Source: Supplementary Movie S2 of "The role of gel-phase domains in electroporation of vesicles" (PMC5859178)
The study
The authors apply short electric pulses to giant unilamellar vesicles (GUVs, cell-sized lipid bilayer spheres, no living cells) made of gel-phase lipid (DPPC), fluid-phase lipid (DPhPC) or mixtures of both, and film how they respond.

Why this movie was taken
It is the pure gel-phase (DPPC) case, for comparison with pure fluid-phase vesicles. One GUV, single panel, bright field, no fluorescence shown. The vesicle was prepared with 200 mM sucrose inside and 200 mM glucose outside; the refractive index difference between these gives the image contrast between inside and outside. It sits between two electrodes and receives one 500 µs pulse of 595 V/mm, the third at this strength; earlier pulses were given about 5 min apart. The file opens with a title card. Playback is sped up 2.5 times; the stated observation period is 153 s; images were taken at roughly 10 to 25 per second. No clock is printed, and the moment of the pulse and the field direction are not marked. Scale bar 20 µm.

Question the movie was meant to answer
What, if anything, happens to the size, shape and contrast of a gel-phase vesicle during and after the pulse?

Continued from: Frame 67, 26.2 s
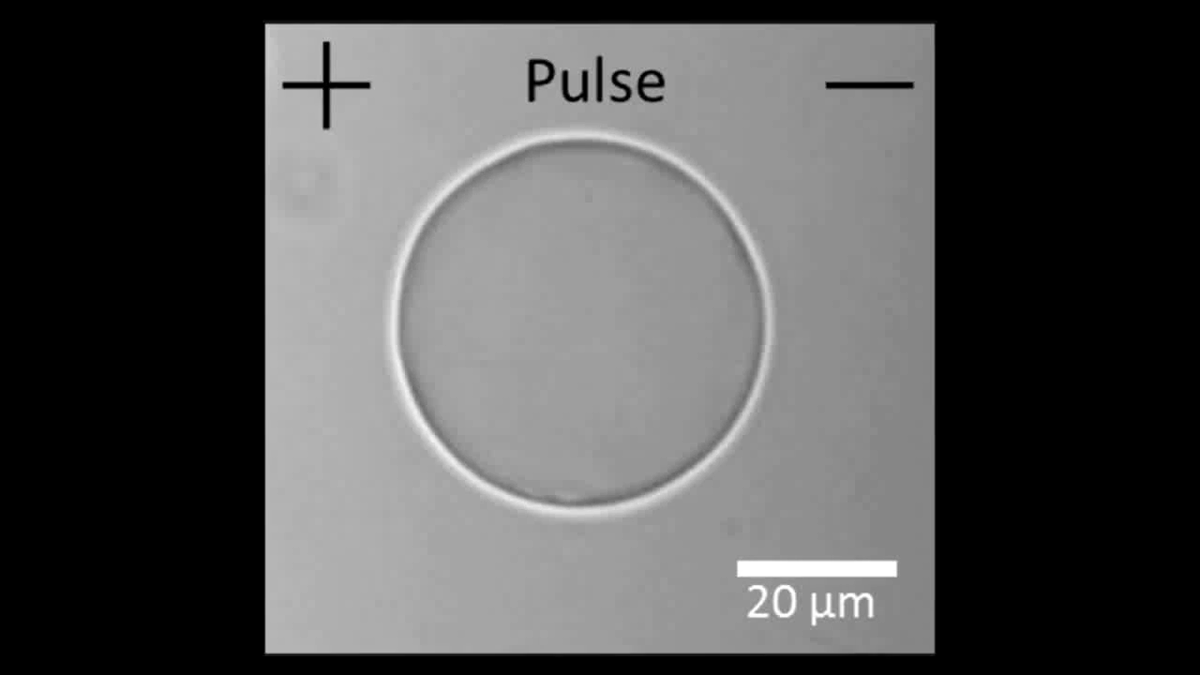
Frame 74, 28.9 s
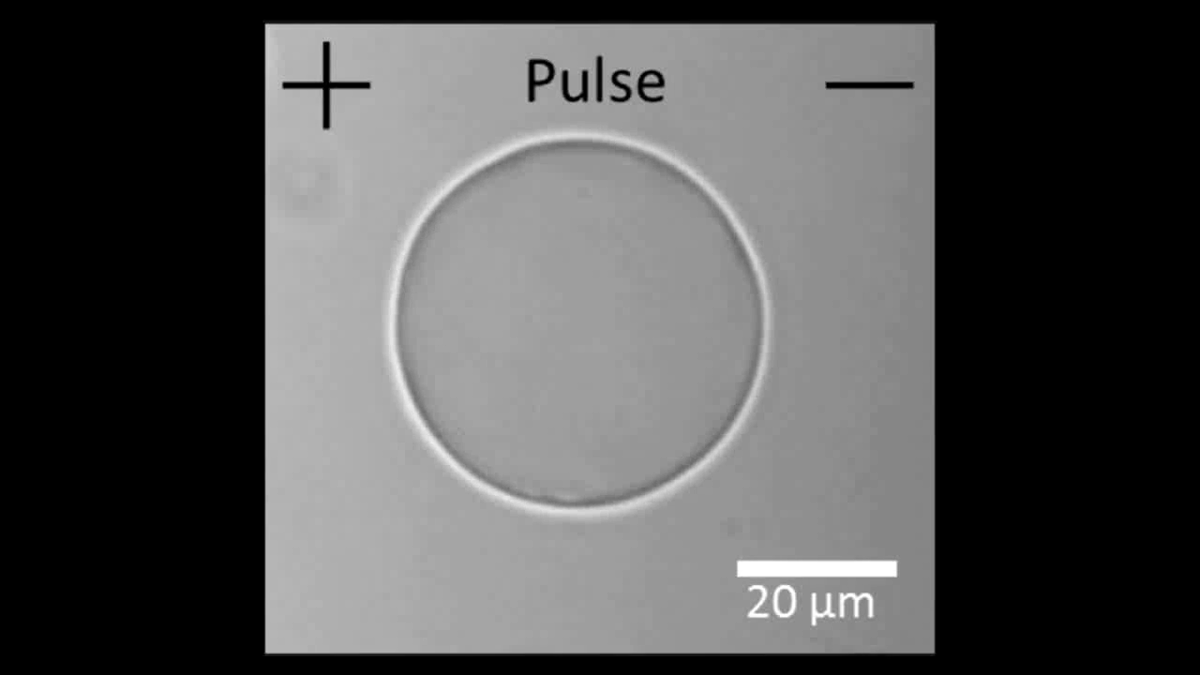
The DPPC shell shows no lasting deformation or large contrast loss while the pulse label is displayed. It remains nearly round and about 48 µm across, and both electrode-facing poles keep a continuous rim. This argues against sustained elongation, a wide polar tear or abrupt loss of membrane, but nanoscopic pores or fine cracks could have formed unseen. The label persists for perhaps 2 to 3 s of real time, so it cannot locate a 500 µs event.

The rim weakens by about 7% by the end of this interval. That could be the first sign of a response, or successive images blended by the movie's encoding, and it is too small to read as leakage. If the pulse came early in this interval, a hole about 5 µm in radius left open would have erased roughly a fifth of the sugar difference, whereas a 1 µm hole would have removed only about a twentieth. The vesicle shifts by about a quarter of a micrometre toward the positive electrode, continuing the earlier drift, so this need not be a field effect.

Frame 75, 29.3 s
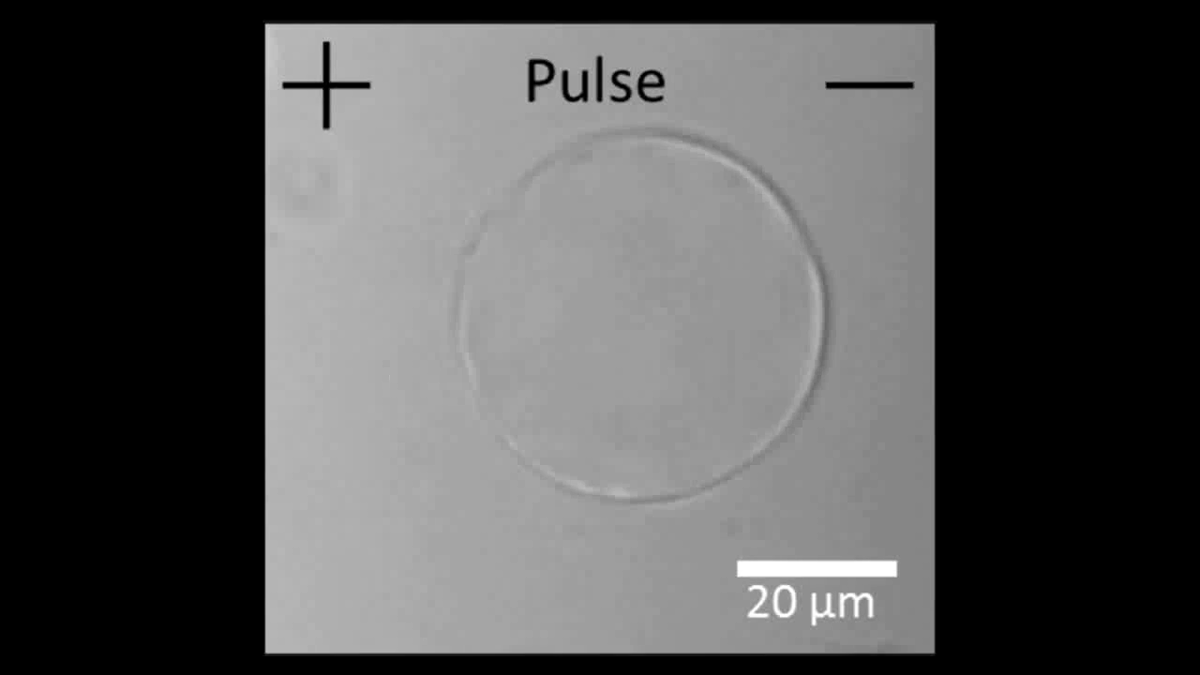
The DPPC vesicle now responds abruptly, so the pulse probably fell in this interval, less than about half a second of real time. The calm in my last two notes was therefore probably pre-pulse.

The shell moves about 8 µm toward the negative electrode while nearby debris stays put. Electroosmotic flow or pulse-driven fluid motion could carry it, but the cause is unclear. The upper part of the flank facing the positive electrode becomes kinked and its rim fades in places, whereas the opposite flank stays continuous. Stiff gel lipid may have cracked or creased there, though faint stretches need not be open holes.

The rim weakens sharply and its bright-dark order reverses around much of the outline, clearest on the flank facing the negative electrode. Mixing of sucrose and glucose could weaken the rim toward nothing but could not invert it. The debris stays equally sharp, so the vesicle itself probably rose, sank or tilted out of focus. Some rapid sugar loss could be hidden beneath this effect. Diameter changes little, arguing against major membrane loss.

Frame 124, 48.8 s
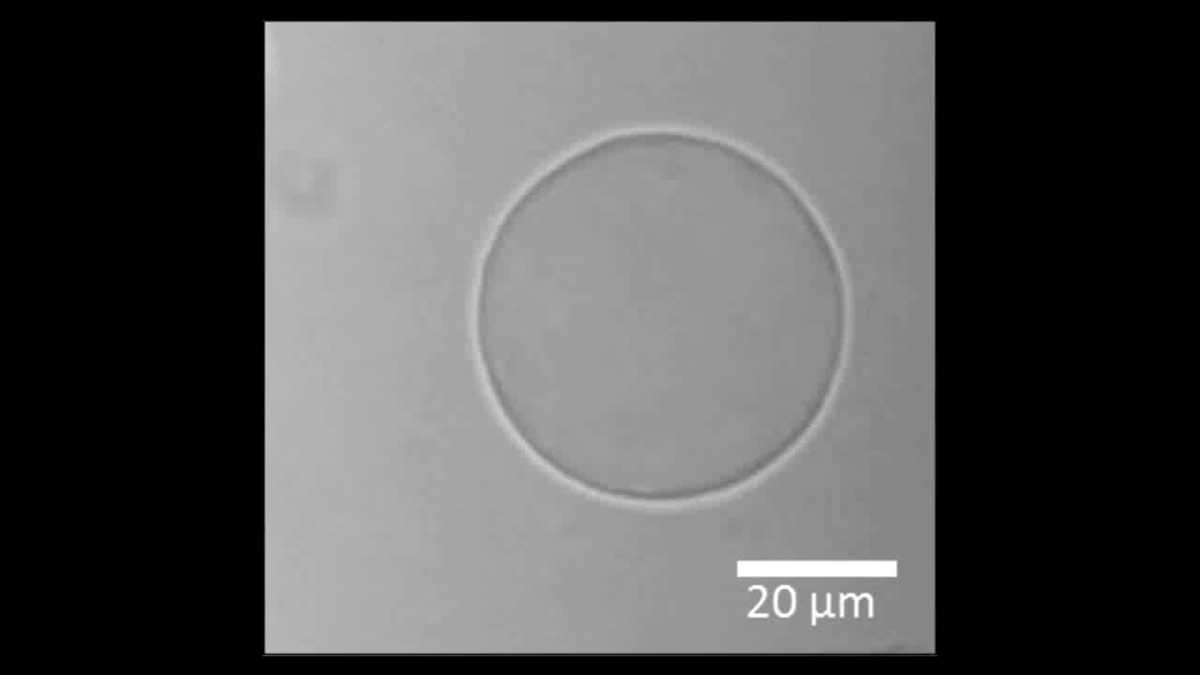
The DPPC vesicle recovers a smooth, continuous outline but not its former contrast. The flank facing the positive electrode becomes whole first, while the upper shoulder toward the negative electrode stays broken and faint a little longer. By about 33 s, a few seconds of real time after the pulse, the rim is continuous all round.

The rim climbs to about two-thirds of its pre-pulse strength near 38 s, then declines to about half by the end of this interval. Because lost sucrose cannot re-concentrate itself, the rebound fits a return from out of focus, with denser sucrose probably letting the shell settle back. The missing third could reflect sugar lost around the pulse or a slightly different resting height. The later decline, with nearby debris equally sharp, fits leakage already under way through defects that gel lipid has not sealed.

The faint, kinked stretch changes sides as contrast returns, so tilt or levelling could explain much of it, although creases or cracks that sprang shut remain possible. Diameter is within 1% of its earlier value, and the shell drifts about 2 µm further toward the negative electrode. The straighter upper shoulder persists.

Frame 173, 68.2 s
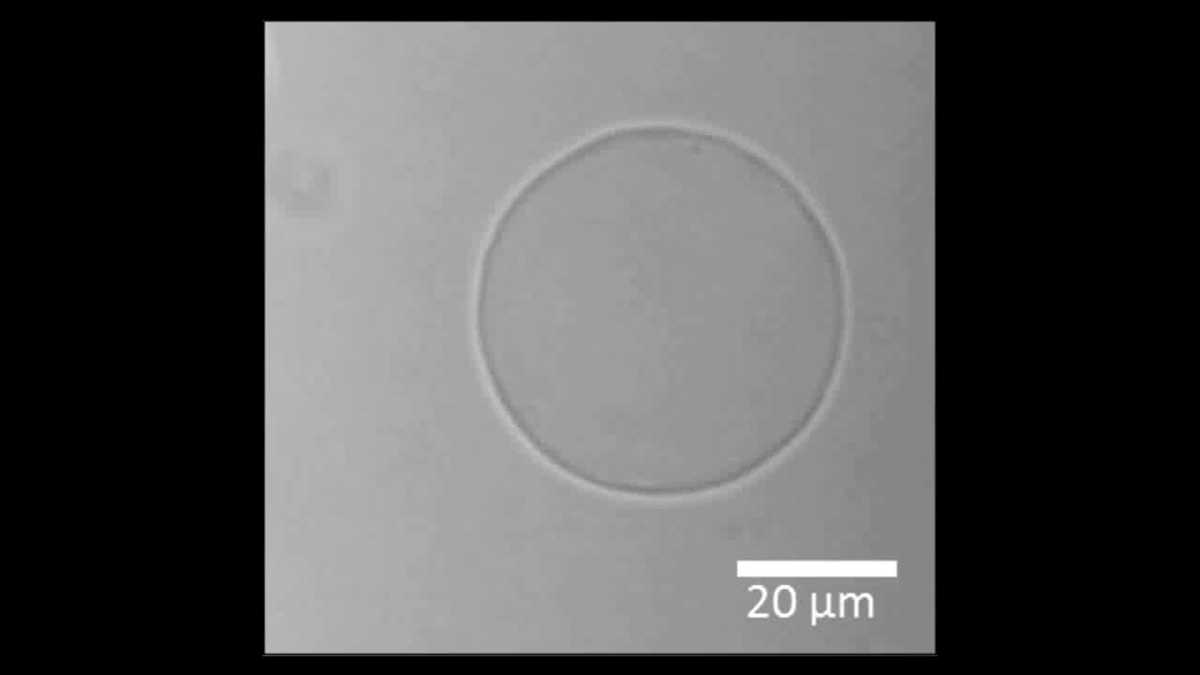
The DPPC vesicle appears to be leaking slowly while keeping its size and shape. Over perhaps 14 to 23 s of real time, its bright rim loses about a third of its strength and the dark line about a fifth, around the whole outline, as expected if sucrose leaves and glucose enters. Fixed debris stays equally sharp, so the microscope focus has held, and only a change in the vesicle's own height could mimic the fading.

The decline continues that of the last interval, which strengthens the case that some small pores or cracks remain open because gel lipids cannot readily flow to close them. If the rim tracks the sugar difference, this pace would fit openings whose radii add up to roughly 0.5 to 1.5 µm, spread over holes individually too small to see. In other work, leaky vesicles that survived a pulse also lost this sugar contrast over time (PMC8188222), though those were charged fluid membranes.

The diameter is unchanged within about 0.2%, consistent with roughly balanced sugar exchange and no detectable membrane loss. The flattened shoulder also persists. A speck inside the upper edge comes and goes, so it is probably a drifting particle rather than a pore.

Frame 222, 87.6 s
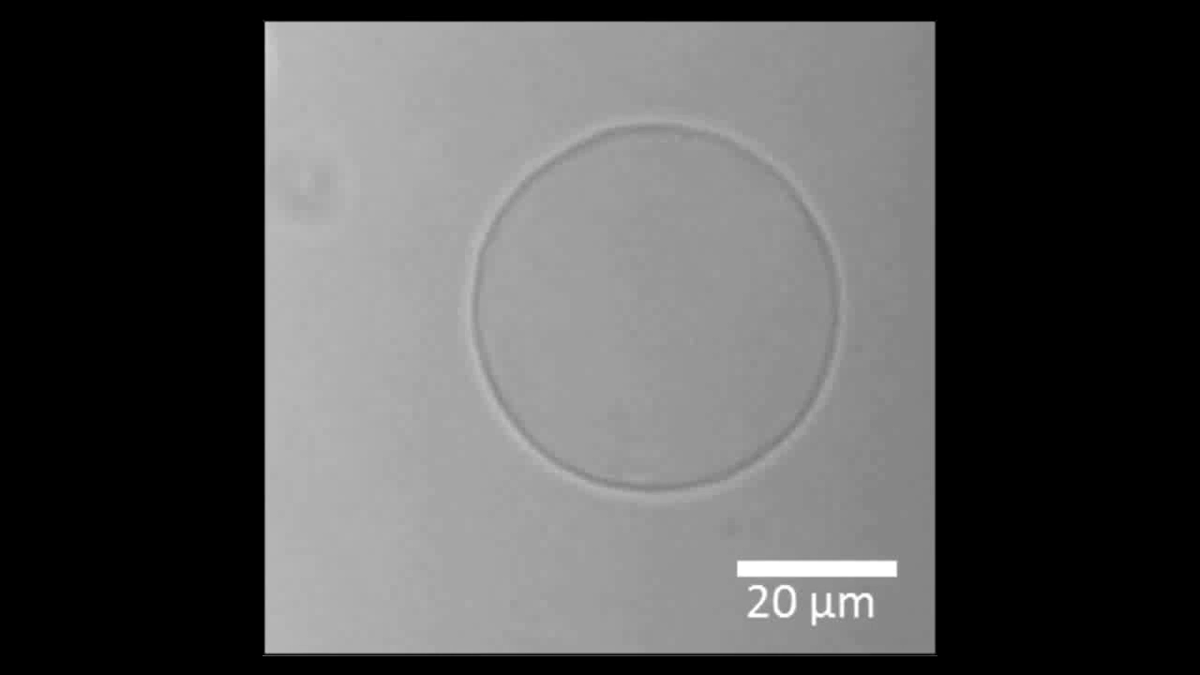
The DPPC vesicle stays closed and keeps its size for perhaps another 14 to 23 s of real time, while its bright outer rim loses about a quarter of its strength, more slowly than before. Slow escape of sucrose through small unhealed defects could explain this. The dark line hardly changes, which pure leakage would not predict. Fixed debris stays equally sharp, so stage focus is not the reason; a small change in the vesicle's height, or contrast from the membrane itself, could be.

Perhaps 40 to 70 s after the pulse, the bright rim keeps about a quarter of its pre-pulse strength and the dark line nearly half. A combined opening equivalent to one hole about 1 µm in radius would have removed half or more of the sugar difference in that time, so openings of that total size remain compatible with what is seen.

The diameter changes by no more than about 1%, giving no sign of the membrane loss that would shrink a vesicle. The straighter shoulder and other shallow facets persist, as expected if gel-phase lipid resists flowing into a smoother sphere. The sub-micrometre sideways drift resembles the pre-pulse motion and needs no electrical cause.

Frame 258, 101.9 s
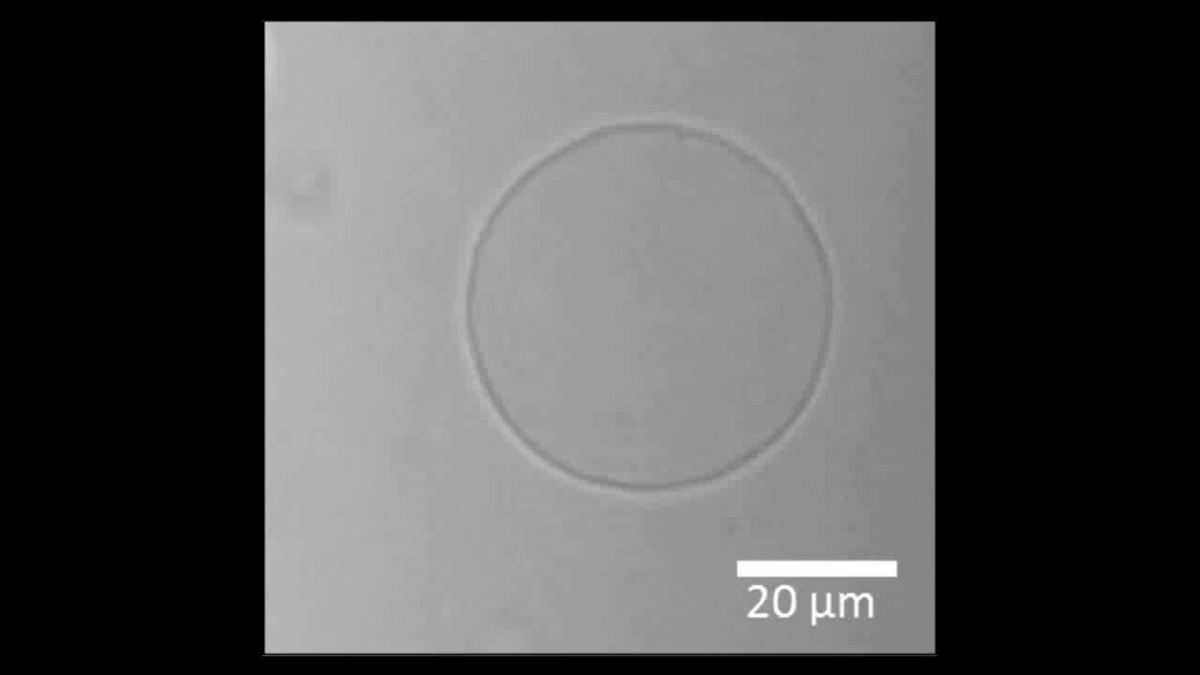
The DPPC vesicle remains closed, with no late rupture or shrinkage. Its diameter is unchanged within measurement error, so membrane loss is not detectable, and shallow facets around the upper half persist, as expected if gel-phase lipid cannot flow to smooth them. The shell drifts less than 1 µm toward the positive electrode relative to stationary debris, continuing the slow motion seen earlier.

The dark line remains continuous and weakens by only about a twentieth, while the bright outer fringe loses about a sixth. Some sugar difference therefore probably survives and is still leaking slowly through small defects. The stationary debris stays equally sharp, so only a change in the vesicle's own height, not a drift of the microscope focus, could mimic this. A tiny dark spot now touches the inner upper edge; it could be a drifting particle or a small fold, and it does not demonstrate a pore.

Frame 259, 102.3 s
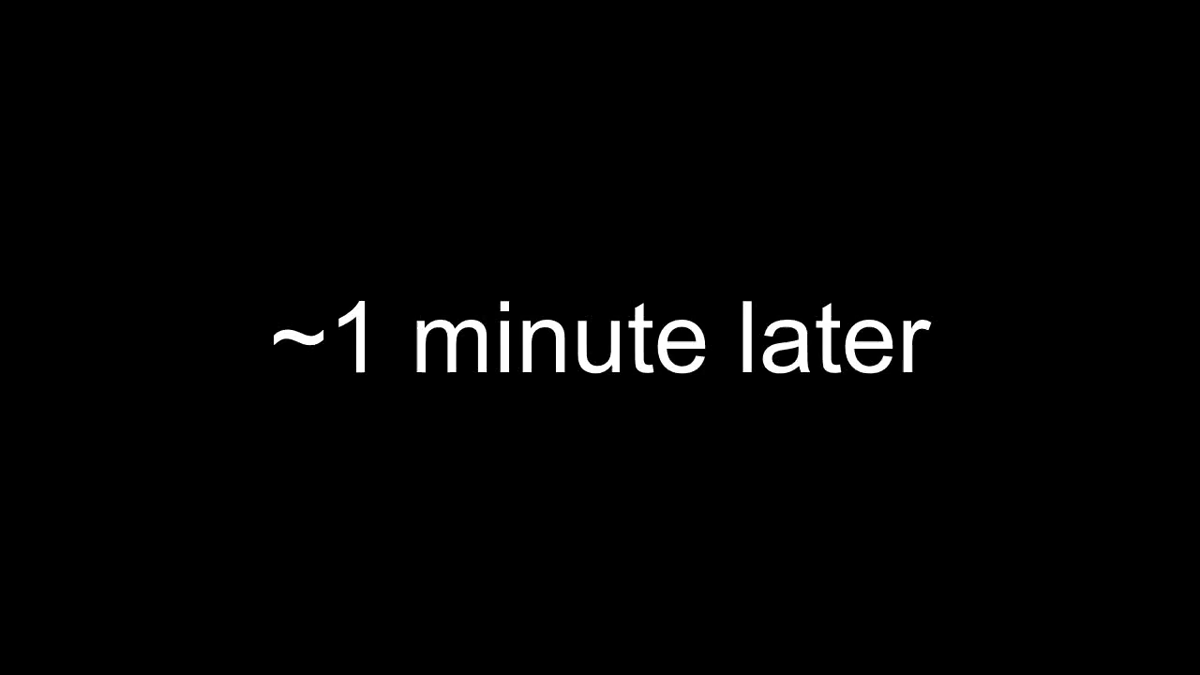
The movie skips about a minute here, so the DPPC vesicle's state is hidden and no change can be assigned to this interval. My note that there was no late rupture or shrinkage therefore covers only the footage before this gap.

The pause makes a useful leakage test because its length does not depend on how frames map to real time, assuming the card gives real time. By the earlier estimate, a 1 µm-radius hole open throughout would erase about two-thirds of the remaining sugar difference in a minute, whereas a 0.1 µm hole would remove only about a tenth. A much weaker rim afterward would favour defects that gel lipid cannot flow to close. A rim of similar strength would favour resealing or only very small pores, although refocusing during the break could mimic either result. Diameter is less sensitive to focus and would better reveal membrane loss, while balanced sugar exchange should leave it nearly unchanged.

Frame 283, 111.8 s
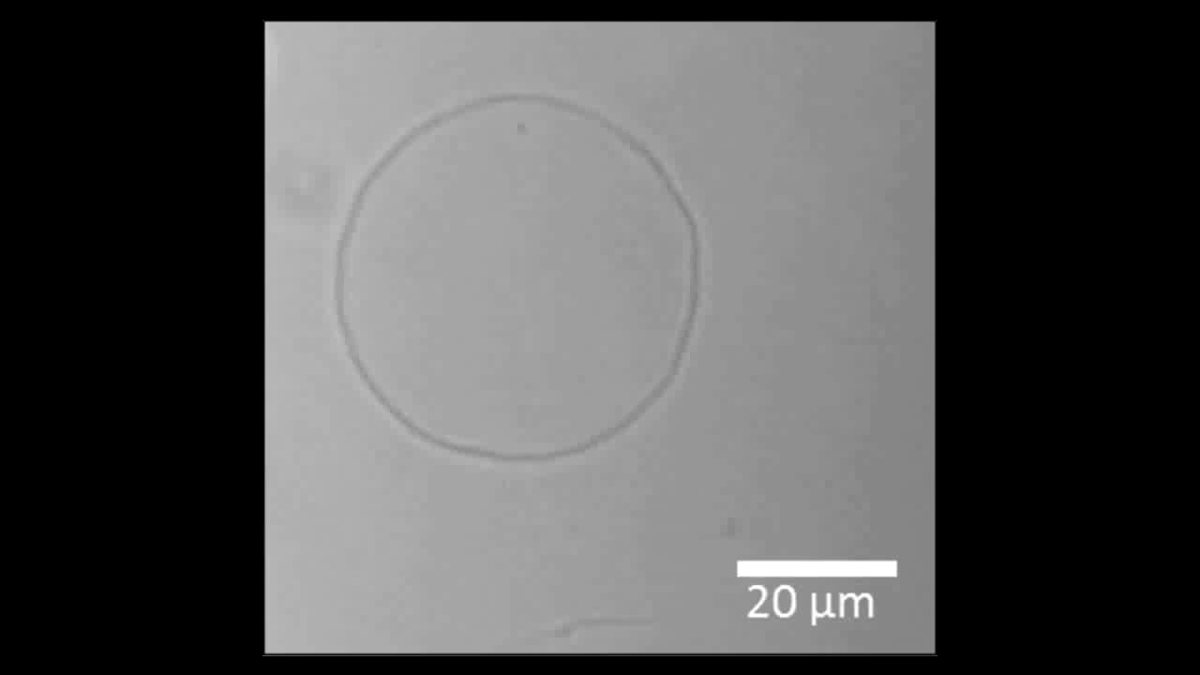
The DPPC vesicle has survived the gap of about a minute as a closed shell, and it probably now holds less of its sugar difference. The bright outer fringe has halved around the outline, while the thin dark line remains continuous and only slightly weaker. This fits the prediction that small defects stayed open because gel lipid cannot flow to close them. Fixed debris looks as sharp as before the break, so refocusing is an unlikely cause, but a change in the vesicle's own height is not excluded. Part of the surviving line may come from the membrane itself.

The shell has moved about 17 µm toward the positive electrode during the gap, passively as far as can be told. Straight segments and blunt corners are clearer on both flanks, and their arrangement differs from before, so the shell has probably turned or developed new bends that solid-like lipid now holds. Measured on the same dark line, the diameter is unchanged at about 45.4 µm, so no membrane loss is detectable.

The dark speck now lies about 4 µm inside the upper edge, so if it is the same one, a drifting particle is likelier than the rim fold I suggested.

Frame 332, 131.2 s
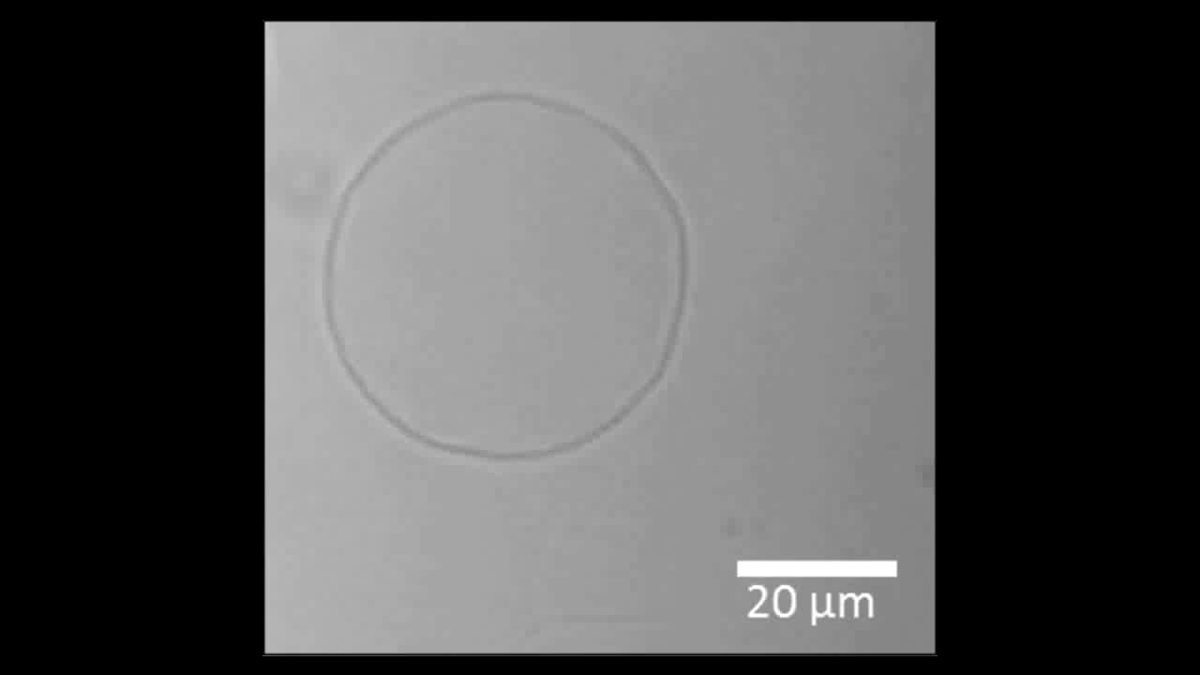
The DPPC shell stays closed and shows no further loss of contrast, so whatever leakage occurred earlier is now slow or has nearly run its course. Both its faint bright fringe and its thin dark line hold their strength, and fixed debris stays equally sharp, so no focus change is masking a decline. The membrane itself may contribute some of the line, so its persistence does not prove that sucrose is still trapped.

The diameter holds at about 45.4 µm on the dark line, which argues against ongoing membrane loss. The vesicle drifts steadily toward the positive electrode by about 1.5 µm past stationary debris, probably in gentle flow. Its blunt corners travel with it in the same arrangement, so they belong to a solid-like shell that moves without visible in-plane rotation or relaxation.

The inner speck fades away while the rim stays intact, supporting a particle leaving focus rather than a fold or pore.

